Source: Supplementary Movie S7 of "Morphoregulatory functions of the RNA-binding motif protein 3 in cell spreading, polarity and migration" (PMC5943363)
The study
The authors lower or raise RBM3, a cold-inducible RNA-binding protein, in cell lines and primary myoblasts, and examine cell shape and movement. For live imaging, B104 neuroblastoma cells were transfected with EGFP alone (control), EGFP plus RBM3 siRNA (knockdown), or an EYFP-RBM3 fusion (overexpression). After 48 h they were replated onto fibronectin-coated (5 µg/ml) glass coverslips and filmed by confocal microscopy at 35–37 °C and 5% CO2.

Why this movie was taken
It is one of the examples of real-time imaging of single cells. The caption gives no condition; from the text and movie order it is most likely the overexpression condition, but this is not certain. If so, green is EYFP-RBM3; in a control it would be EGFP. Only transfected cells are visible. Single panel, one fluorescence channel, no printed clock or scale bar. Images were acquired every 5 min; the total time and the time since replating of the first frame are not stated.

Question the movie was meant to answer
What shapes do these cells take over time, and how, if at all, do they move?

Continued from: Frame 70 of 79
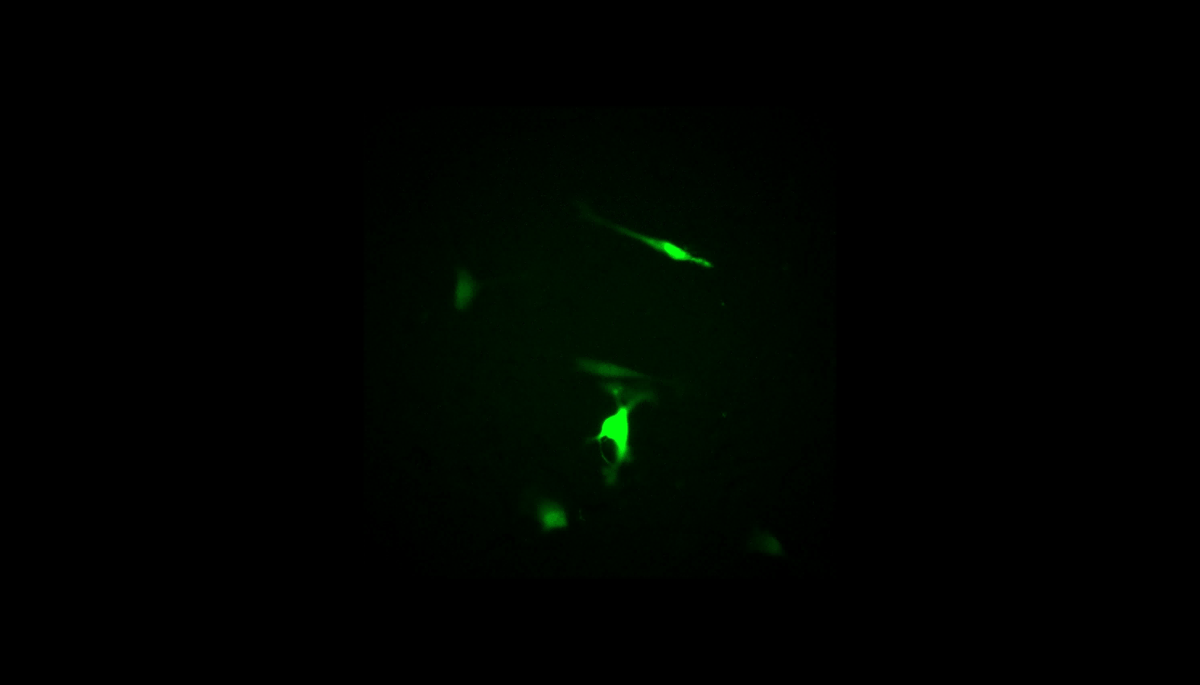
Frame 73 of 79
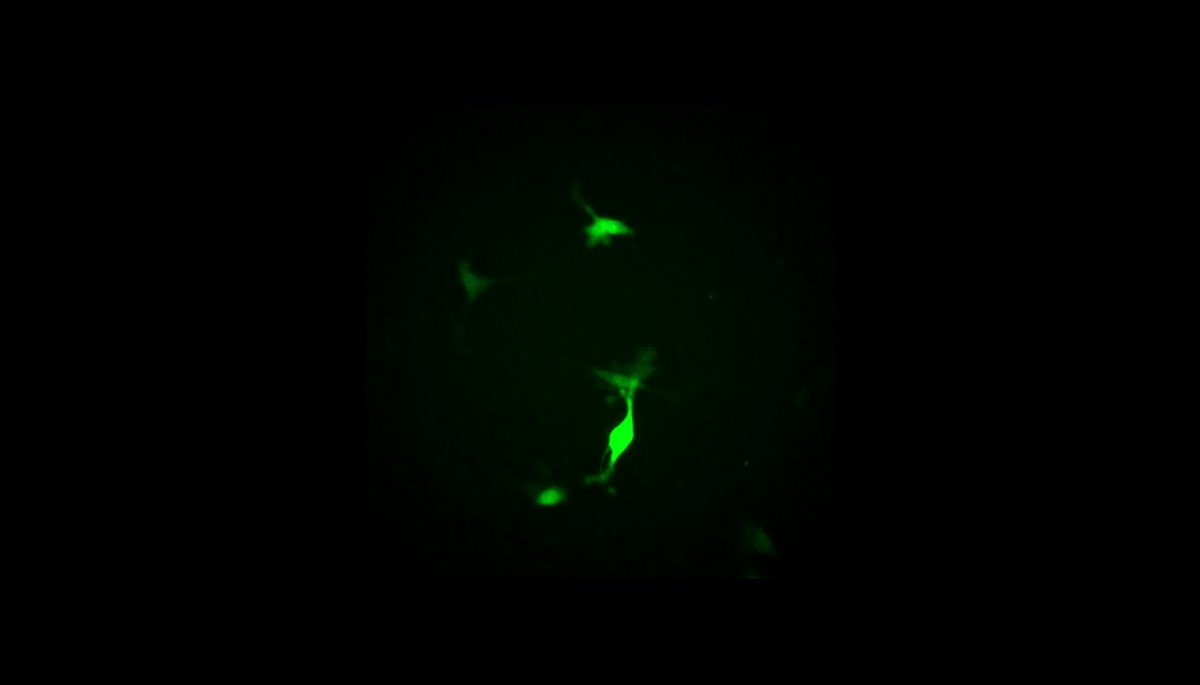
The returning cell contracts first and travels afterwards, pulling its body up to a front already in place. It withdraws its short rear process and rounds into a bright ball within 5 min with little advance, then covers more than two body widths in the next two intervals. Its leading tip holds, so front adhesions probably resisted while myosin hauled the body forward. It then re-spreads with ragged flank lobes, which may redirect it.

The brightest cell narrows into a spindle strung between opposed ends, its body nearly still, as expected if their pulls balance. Its upper arms draw together into a taut process reaching the central cell, and a veil grows beyond. The veil may be the brightest cell's ruffling front passing over or under its neighbour, but one channel cannot exclude the central cell's own protrusion.

The neighbouring cell compacts into an oval and advances less than a body length. The leftmost cell pushes out three corners almost in place, one trailing a faint process. The newcomer slows, so its persistence was brief.

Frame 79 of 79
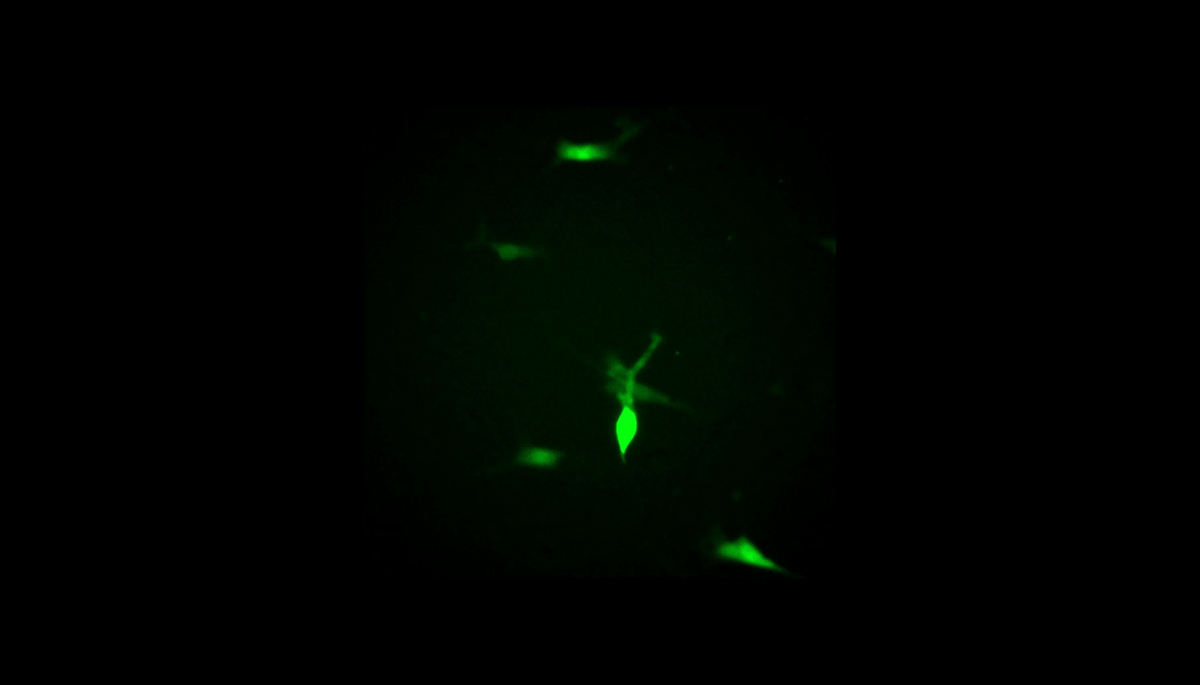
The returning cell again settles its direction by clearing competing protrusions, then moves in a burst. Its flank lobes disappear within 5 min, its front broadens, and the body rounds into a bright ball as it travels nearly three body widths in 10 min, probably hauled by myosin. It then flattens into a spindle lying across its path, so polarity resets once more.

The brightest cell withdraws its lower arms to a short taper, yet its body barely advances. Its upper veil narrows into a long process with a small tip. That process stays continuous with the brightest cell as the central cell slides across it, supporting the veil's origin there; crossing evidently does not stop either cell.

The neighbouring cell flattens into a spindle and advances about a body length. The leftmost cell loses its lower process and follows its faint side arm. A much brighter body enters beside the dim newcomer. A dark gap separates them at first and the newcomer keeps its own tapered outline, so this is probably a second cell that then slides over or under it.

Over about 6.5 h, these cells move episodically, repeatedly rebuilding their fronts. Without a matched control, this cannot be attributed to RBM3.

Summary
B104 cells move on fibronectin by alternately spreading, stretching between adhesions and contracting. Actin assembly, probably Rac-driven, pushes out veils and processes, integrin adhesions hold them, and myosin probably hauls the body forward when one end yields. Compact cells at 0 min become spindles or polygons by about 25 min. By 55 min one cell has lost its tail, rounded into a bright ball and re-spread displaced. The brightest cell repeatedly splits and rebuilds its front: four-armed at 115 min, two-ended at 215 min, and a spindle with a long leading process at 390 min. Between about 210 and 235 min all five tracked cells, one after another, shorten or shed a trailing end while advancing. From about 270 to 345 min the returning cell (probably the upper cell, back in view) leaves a piece behind, then reabsorbs it. Its largest single jump, about two body widths, comes at 200–205 min, and its longest sustained run between 345 and 375 min. Stalls coincide with opposed attached ends, and rear release usually accompanies displacement.

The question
The cells cycle through compact, polygonal, triangular, multi-armed and spindle shapes, often within 5 to 15 min, and they do move, in bursts with frequent turns and reversals. Frames 1 and 6 show spreading; 12, 24, 42, 50, 70 and 73 show body jumps; 34 and 53 show shape change with little net travel by the brightest cell; 55 shows the leftmost cell reversing. Four tracked cells end roughly six to nine body widths from where they began; the central cell wanders out and back, ending less than half as far. The movie clearly answers what shapes form and that cells migrate. It only partly answers how, because actin, myosin and adhesions are unlabelled. It cannot show an RBM3 effect: the condition is uncertain and there is no control here.

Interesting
1. The returning cell reabsorbs a piece that looked detached (frames 55–70). No link shows above background in frames 55–59, yet the piece keeps nearly constant fluorescence, then loses about a third once a stalk forms (frames 62–64). A tether too thin to see could preserve cytoplasm and membrane; re-fusion is the alternative. Reabsorption is fairly certain, continuous tethering less so. A membrane marker with higher-resolution imaging would show the link, and photobleaching the piece would test exchange.

2. Cells often round into bright balls before or during jumps, then re-spread without dividing (frames 12, 50, 70, 73). Contraction may be a step in migration, possibly pulling the nucleus toward an anchored front. The sequence is clear, the cause uncertain. Myosin and nuclear reporters, with local myosin inhibition, would test it.

3. The brightest cell's process and the central cell cross without either obviously stopping (frames 73–79), suggesting weak contact inhibition. Confidence is moderate, since one channel cannot show whether they touch. Two-colour labelling with z-stacks, comparing protrusion before and after contact, would test this in matched control, knockdown and overexpressing cells.

